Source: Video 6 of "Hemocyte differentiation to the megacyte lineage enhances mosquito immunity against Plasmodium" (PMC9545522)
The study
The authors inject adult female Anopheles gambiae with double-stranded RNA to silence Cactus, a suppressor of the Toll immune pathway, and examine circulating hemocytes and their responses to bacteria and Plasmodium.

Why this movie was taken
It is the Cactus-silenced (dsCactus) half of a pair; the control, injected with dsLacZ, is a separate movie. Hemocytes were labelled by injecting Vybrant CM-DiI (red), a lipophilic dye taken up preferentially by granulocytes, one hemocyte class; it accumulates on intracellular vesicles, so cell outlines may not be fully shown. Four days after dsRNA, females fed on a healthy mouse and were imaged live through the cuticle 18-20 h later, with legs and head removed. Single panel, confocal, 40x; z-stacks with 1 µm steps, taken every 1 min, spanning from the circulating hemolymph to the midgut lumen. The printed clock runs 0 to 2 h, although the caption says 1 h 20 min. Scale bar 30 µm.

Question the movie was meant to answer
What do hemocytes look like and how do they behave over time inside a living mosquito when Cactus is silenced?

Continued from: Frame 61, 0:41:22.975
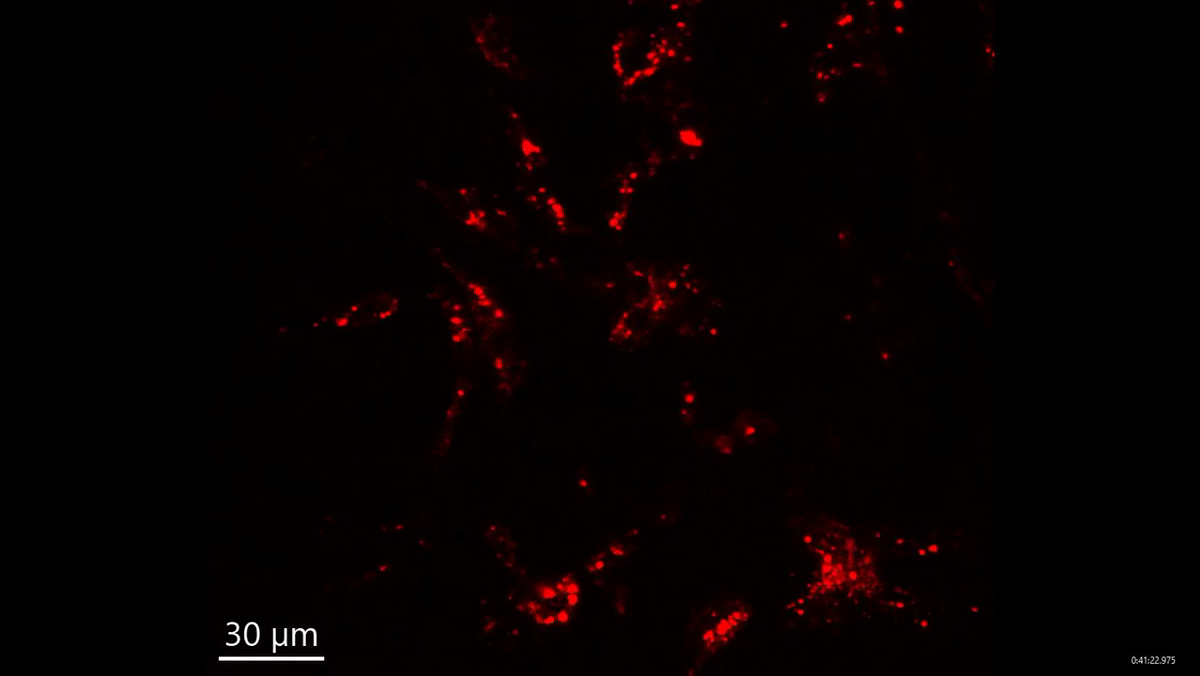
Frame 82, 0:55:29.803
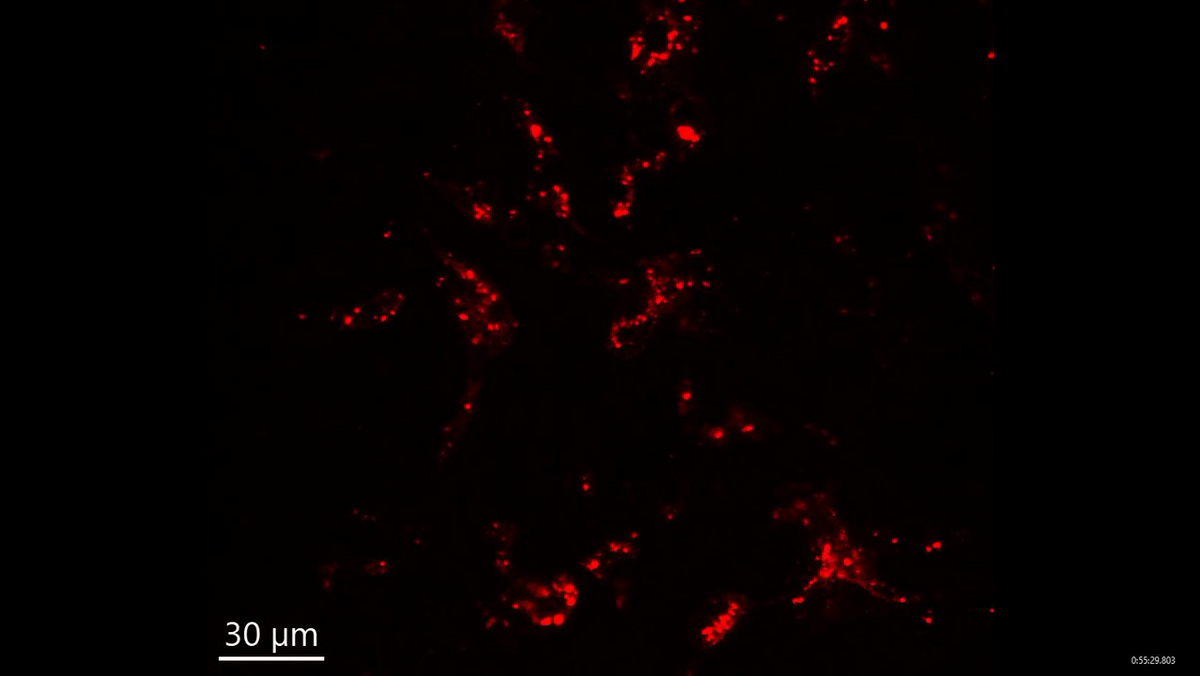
One granulocyte now looks truly motile. The cell with the thin process pulls in its far end by roughly 10-15 µm between 41 and 55 min, while vesicles at its front move about 4 µm into the process base and the dim process tip reaches farther forward. Cells on the same side drift only about 3 µm, so front protrusion with rear retraction, a crawling-like step, fits better than tissue carriage. Its vesicles end beside those of the long-tailed cell, whose shaft persists; contact cannot be judged.

The very large body is reorganizing. Between about 44 and 48 min its fine vesicles thin out along the flanks, and a beaded line becomes distinct between its core and a base corner. Beside it, a very dim lobe, already outlined some 20 µm from the core by 45 min, brightens from about 51 min. Stationary puncta lost at the earlier depth shift reappear over 43-47 min, so returning depth, rather than new growth, may reveal much of the lobe. A dim strand also comes to join the small neighbouring cell to the body's other base corner by 52-55 min.

A central granulocyte turns a loose ring of vesicles into a hooked single file about 17 µm long, consistent with transport into a narrow arm. Most other cells shift only 1-4 µm.

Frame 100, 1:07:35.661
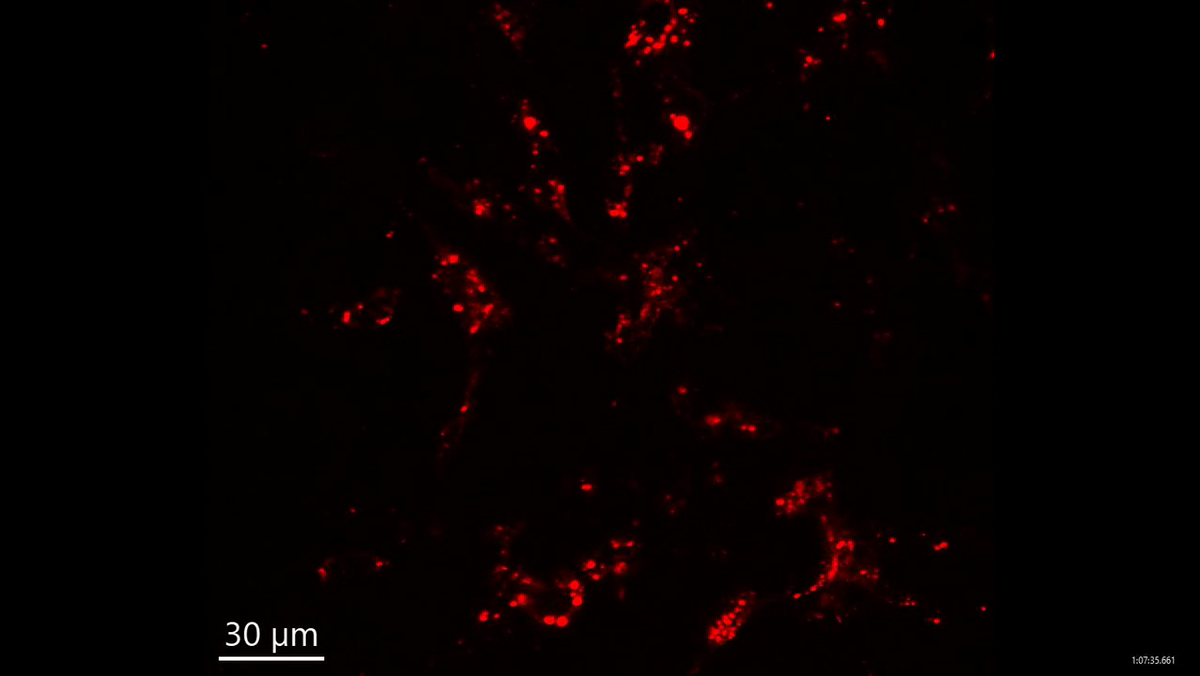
The lobe beside the very large body fills with bright vesicles. Bright puncta appear in it from about 57 min, and by 65-67 min they form a compact cluster about 17 µm long, some 20 µm from the core. Over the same period the core thins into a curved, beaded line, and the line to one base corner breaks up, yet the outlying puncta hold within about 2 µm. Transport of vesicles along a spreading arm would fit. However, several unrelated puncta elsewhere, including a stationary one lost earlier, also come into view around 60-68 min, so changing depth probably reveals part of it. The lobe joins the core by only a few puncta, so a second cell fits too, and my preference for a single branched cell weakens. The dim strand to the small neighbouring cell persists.

The central granulocyte's hooked file loosens into scattered vesicles from about 61 min, so that arrangement was reversible too. The cell that had gathered its vesicles into a crescent now spreads them into a wide cup-shaped arc, and a new bright body appears among the neighbouring clusters by about 1:07.

The motile cell's vesicles advance about another 6 µm, partly with the tissue, leaving both cells' vesicles in one group, from which the long-tailed cell's shaft still extends.

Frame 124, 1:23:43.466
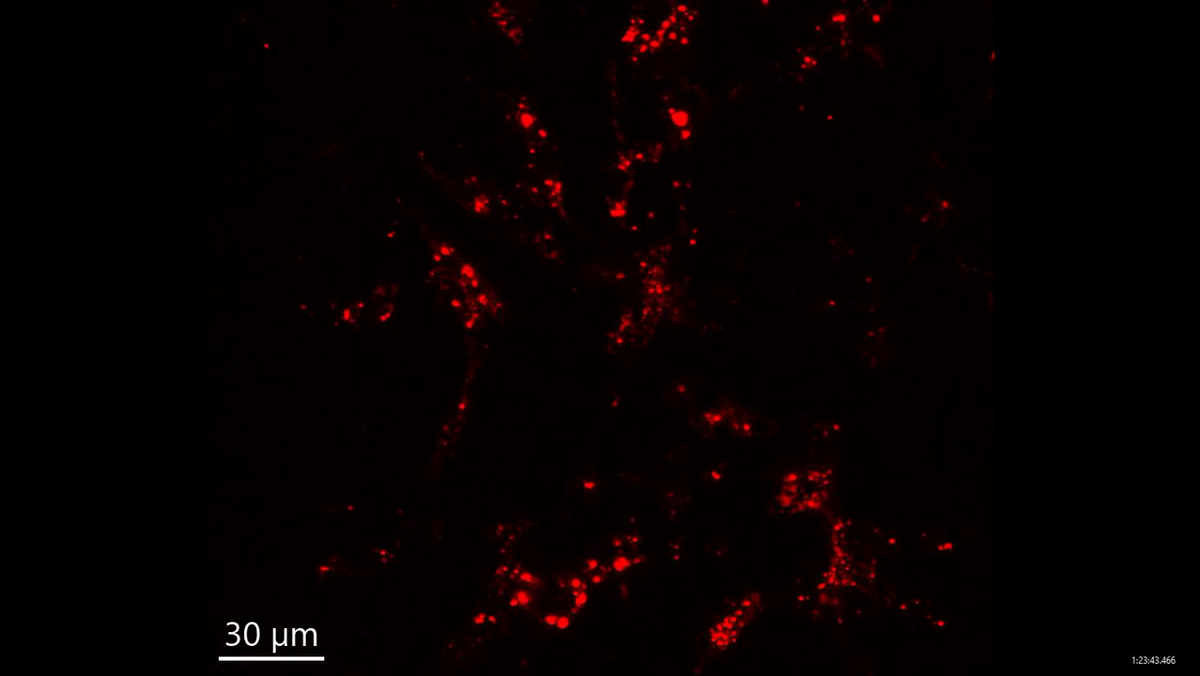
The lobe beside the very large granulocyte now looks like a cell body in its own right. Its compact vesicle cluster starts to open by about 1:10, and from 1:12-1:15 its vesicles form a ring roughly 14 µm across around a smaller unlabelled center, possibly a nucleus. The imaged depth is steady here, so this opening is more likely real. It favours a second granulocyte in contact with the large one over the spreading arm I proposed, although a vesicle-poor patch of one cell could look similar. A thin, dim bridge still links the two, so separation is not shown.

The core narrows, and the beaded line to its base corner persists until about 1:20, then disperses to a few puncta, while the dim strand from that corner to the small neighbouring cell remains. Retraction or vesicle withdrawal would fit. The other outlying puncta hold within about 2 µm.

In the arc beside the cup-shaped cell, the bright body that appeared by 1:07 persists and the bright vesicles together cover more area; clustering, fusion and rise into focus cannot be distinguished. Tissue carriage is nearly stopped, and the long-tailed cell's shaft persists.

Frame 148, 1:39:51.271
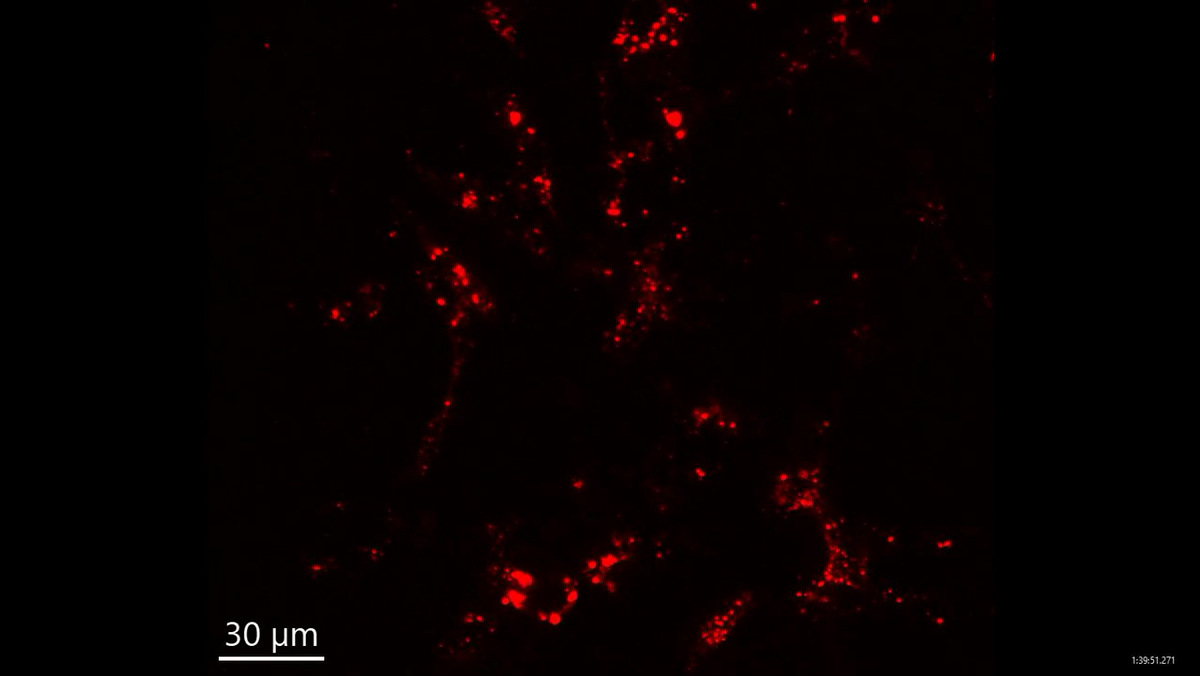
The tissue sliding I called nearly stopped has resumed, but in the opposite direction to the early slide, and the granulocytes remain attached to it. Many cells move back 3-4 µm, starting at about 1:30, while the outlying puncta near the very large body and a lone stationary punctum stay put. Such a reversal suits an organ shifting or relaxing slowly better than cells crawling in step, and again supports two layers moving differently.

The slender process about 40 µm long is carried sideways by about 4 µm with its cell, without shortening. More puncta become distinct along it, consistent with vesicles moving into it, though a slight depth change could reveal them too.

In the large body, fine vesicles regroup into a bent core with a short row toward the base corner that had emptied, so that withdrawal was at least partly reversible. The lobe's vesicles now partly cover its clear center, which weakens the nucleus and second-cell reading; the link between them persists.

In the arc beside the cup-shaped cell, vesicles gather into fewer, larger bright bodies, the largest growing from about 9 to 17 µm². Clustering, fusion or overlap in depth all remain possible.

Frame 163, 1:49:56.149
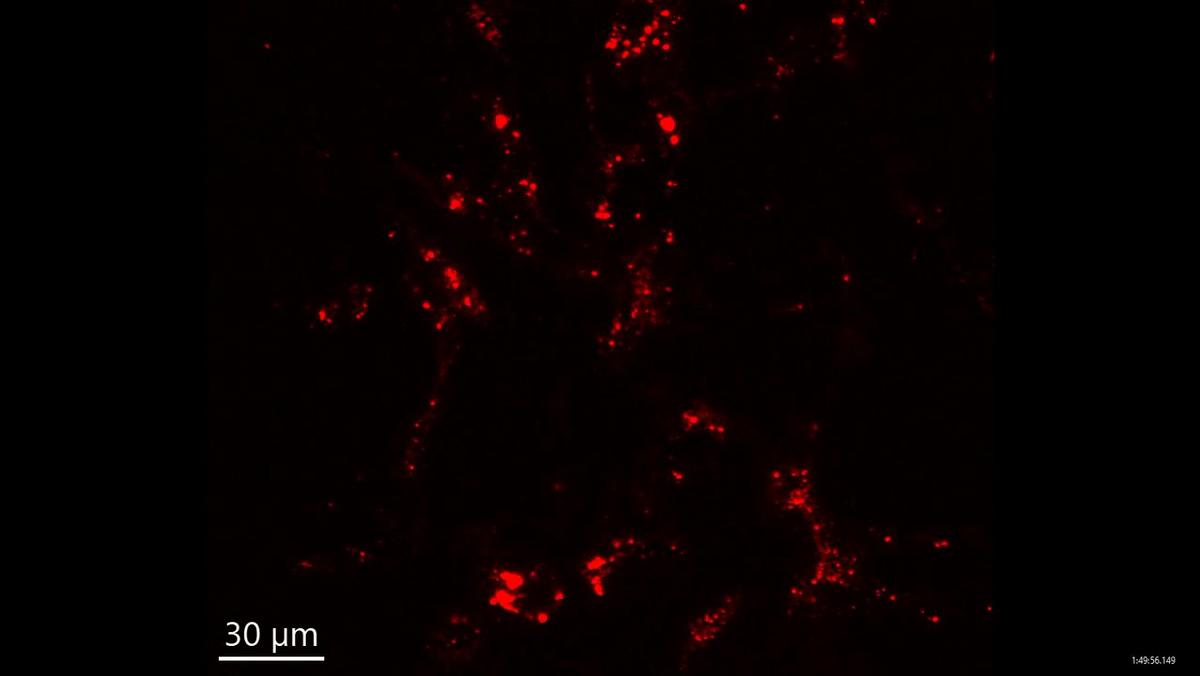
The granulocytes stay attached while the tissue keeps carrying them. Most move another 3-4 µm the same way, the long slender process included and still unshortened, so it probably lies along the same moving surface. Two small vesicle clusters travel about 6 µm, while the outlying puncta beside the very large body shift only 1-2 µm, again pointing to unequal attachment or different layers.

In the large body, the core follows the tissue by about 3 µm and the lobe hardly moves. The vesicles between them now form an almost continuous beaded bridge. That swings me back slightly toward one branched cell, although two touching cells would look similar.

Beside the cup-shaped cell, the two brightest bodies come to touch and the neighbouring cluster tightens, while beads between these groups disappear and their gap widens from about 4 to 7 µm. Vesicles are probably being gathered into separate clumps, possibly in separate cells, though some may simply have left focus; fusion still cannot be shown.

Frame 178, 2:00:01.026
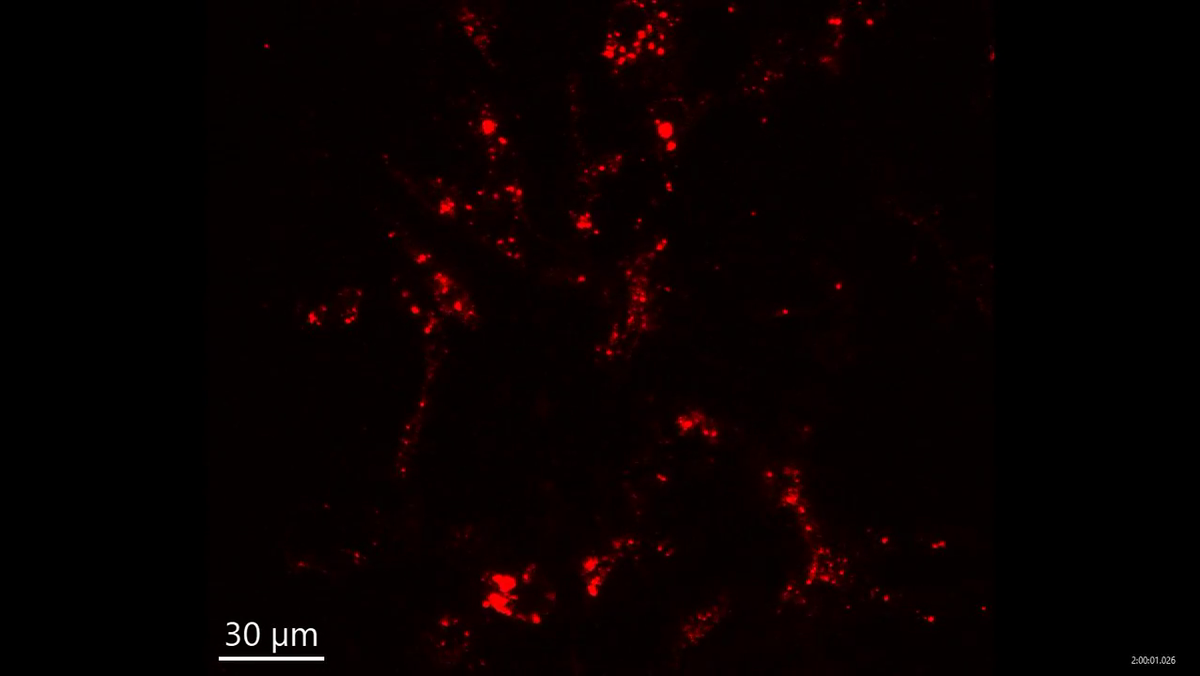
The granulocytes end the two hours still attached, carried another 2-6 µm by slow tissue movement rather than visibly crawling. A compact cluster near the middle moves nearly 6 µm while a punctum beside it holds, widening their gap from about 10 to 16 µm, so neighbouring vesicles again lie on differently moving surfaces or in separate cells. The long slender process travels with its body and stays about 40 µm long, supporting a stable, attached extension.

In the very large body, the bridge thins to a looser row of beads while core and lobe move together by about 2 µm. Most other cells drift that far the same way, so shared carriage explains it without a mechanical link, and one cell or two remains unresolved. The outlying puncta shift less. In the cup-shaped cell, vesicles opposite the bright clump fade, through redistribution or depth shift.

Overall, these granulocytes in a Cactus-silenced mosquito look adherent and internally active. Whether losing Cactus causes this requires the dsLacZ control.

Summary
Granulocytes are the mosquito's phagocytic blood cells, and many hold onto tissue rather than circulate. Silencing Cactus should free the NF-κB factor Rel1 and activate Toll signaling without infection, although the movie carries no Toll reporter. Throughout the two-hour clock, granulocytes stay tissue-bound and none is seen swept away in the hemolymph.

Slow tissue movement, perhaps of the gut, carries a typical cell about 10 µm one way during the first 16 min, faster on one flank. It nearly stops, then carries cells back the opposite way by about 7-8 µm after about 1:30. The very large vesicle-packed body moves less, and a few lone puncta hold still, so at least two layers move differently.

Meanwhile cells remodel. One compact granulocyte draws out a tail by 10 min, and the slender process persists to 2:00. Its neighbour bears a thin process by 0:35 and pulls in its opposite end by about 0:55. The large body, compact at 0:00, later shows a core and a vesicle-bearing lobe joined by beads (clear at 1:07). Vesicles repeatedly form files, rings and clumps, then disperse, suggesting active transport. The imaged depth shifts at 0:33-0:35 and drifts back by about 1:10, so some appearances in that period are not new structures.

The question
The movie answers this partly. In this Cactus-silenced female, visible granulocytes are adherent, vesicle-rich and varied: rounded cells with vesicle rings (0:00), tapered or elongated cells (0:10, 0:32), and cells with long processes or lobes (1:07, 2:00). They remain in view for two hours, moving mainly with tissue, while changing outline and moving vesicles inside. One cell, with front protrusion and rear retraction between 0:35 and about 1:00, is the best candidate for independent crawling.

In the companion dsLacZ movie, dye-filled cells look smaller, more compact and mostly attached too, with fewer long processes. That fits an effect of Cactus loss on size and spreading, but one mosquito each, with possible differences in dye loading and depth, cannot establish it. Full cell shape and size remain uncertain because CM-DiI marks vesicles, and whether the large body is one cell or two is unresolved. The clock advances about one minute per image, matching the stated interval, so rates follow it despite the caption's shorter duration.

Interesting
1. One granulocyte keeps a slender process about 40 µm long even as tissue carries it sideways. It could be a stable anchor or a sensing extension. I am fairly confident that it persists, but not of its function. A membrane marker, together with actin or microtubule inhibitors, would test what maintains it.

2. The large body's core and lobe stay linked by beads, and a dim strand joins its base to a small neighbouring cell from about 0:52 to at least 1:24. This could be one branched, spreading cell or several granulocytes in contact. In the companion membrane-labelled movie, a megacyte (a very large granulocyte class) spreads to about 35 µm while its dye-filled vesicles stay central, so a single cell this large is plausible. Confidence in either is low. Membrane and nuclear labels with full z-stacks would decide.

3. In the cup-shaped cell and its neighbours, small vesicles give way to fewer, larger bright bodies, mostly between about 1:24 and 1:50. This could be endosome or lysosome fusion during maturation, perhaps before secretion, or merely clustering. Confidence is moderate for gathering and low for fusion. Lysosomal dyes, photoactivated vesicle labels and faster imaging could separate these, with dsLacZ cells testing dependence on Cactus.

